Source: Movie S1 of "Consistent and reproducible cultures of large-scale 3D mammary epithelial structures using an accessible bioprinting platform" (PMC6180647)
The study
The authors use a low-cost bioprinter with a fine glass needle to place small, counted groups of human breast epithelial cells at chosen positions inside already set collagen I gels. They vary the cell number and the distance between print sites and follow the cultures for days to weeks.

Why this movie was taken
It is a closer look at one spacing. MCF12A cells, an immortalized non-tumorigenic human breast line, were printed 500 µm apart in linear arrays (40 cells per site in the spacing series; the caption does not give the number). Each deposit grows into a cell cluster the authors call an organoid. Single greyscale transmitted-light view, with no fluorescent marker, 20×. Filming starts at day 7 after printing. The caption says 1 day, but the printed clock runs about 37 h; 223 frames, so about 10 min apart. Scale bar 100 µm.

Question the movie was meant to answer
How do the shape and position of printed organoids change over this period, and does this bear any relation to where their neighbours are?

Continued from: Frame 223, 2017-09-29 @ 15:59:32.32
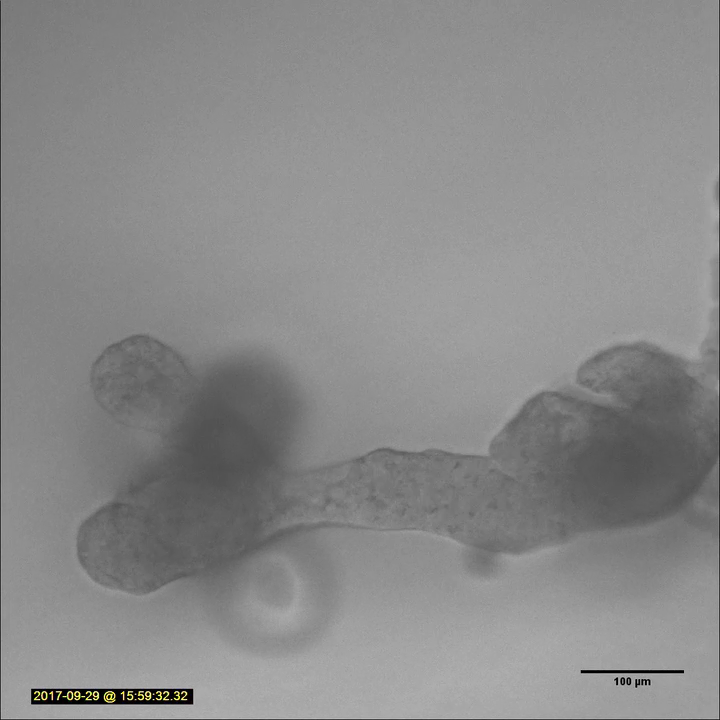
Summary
Two printed MCF12A organoids became joined by a collectively invading bridge of cells. At 02:57 on 28 September the left organoid already extended a tapered, roughly 230 µm cord, while the right showed only loosened, bulging cells on its facing side. Between 02:57 and 05:47, with about 70 µm of gel still between the fronts, the bodies came some 10–15 µm closer. The cord's tip advanced, at about 12 µm/h from 05:47 to 09:27, with a slender leading part and followers filling a column behind. From about 11:17 no clear gap remained, at least in projection. The front then stalled while the cord widened: the part near the contact went from about 40 µm to 70 µm by 03:10, probably through cells packing in from behind. Between 03:10 and 07:50 on 29 September the bodies drew about 15 µm closer again, then paused. This fits contraction along an anchored cord, by actomyosin in other systems, but force was not measured. At 15:59 the organoids remained distinct lobes joined by a cellular bridge about 75 µm wide. Junctions, collagen fibrils and any lumen were not resolved.

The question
The movie answers it partly. Shape changed greatly: an elongating cord (02:57 to 09:47) became a thick bridge (17:33 to 15:59), and the right organoid repeatedly loosened and smoothed its facing margin. Position changed modestly, in two clear episodes of roughly 10–15 µm each, one before contact and one 16–20 h after it, with a weaker approach between them that compaction of the right organoid may explain. All are small beside field drift, and refocusing limits their accuracy. The relation to neighbours is suggestive: the left organoid's sustained outgrowth pointed only at its neighbour, its away-facing branch never lengthened, and the bodies moved toward each other. The same group describes neighbouring deposits sending directional extensions and fusing (PMC6522494). However, the cord and branch both predate filming, so how direction was chosen is not shown. One pair, without isolated or differently spaced controls, cannot separate a neighbour effect from chance.

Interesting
1. The left organoid supplied nearly all the invasion across this gap, although both bodies lay across the same gel. Leader-like cells may arise unequally, or the first cord may suppress or replace the neighbour's outgrowth. The asymmetry within the gap is certain, its cause unknown; the right organoid's far side, where strands leave the view, was not followed. Test: image many pairs from printing, with leader markers such as keratin 14, and ablate the leading cord.

2. The away-facing branch rounded into a knob on a short neck while the opposite cord grew. It may lack leaders or aligned collagen, or lose cells to the cord. Rounding is fairly certain; competition is a guess. Test: photoconvert knob cells and image collagen by reflectance or second harmonic.

3. The bodies approached both before their cells met and again once a thick cord joined them, so a cellular bridge was not needed for the first approach. Traction through collagen may act first and contraction along the cord later. In human mammary organoids, branches do put the gel ahead of them under tension, which cutting the gel releases (PMC8115695). Confidence is moderate for both movements, low for the mechanisms. Test: track beads in the gel, cut the gel before contact or the cord after it and watch recoil, and inhibit myosin with blebbistatin.

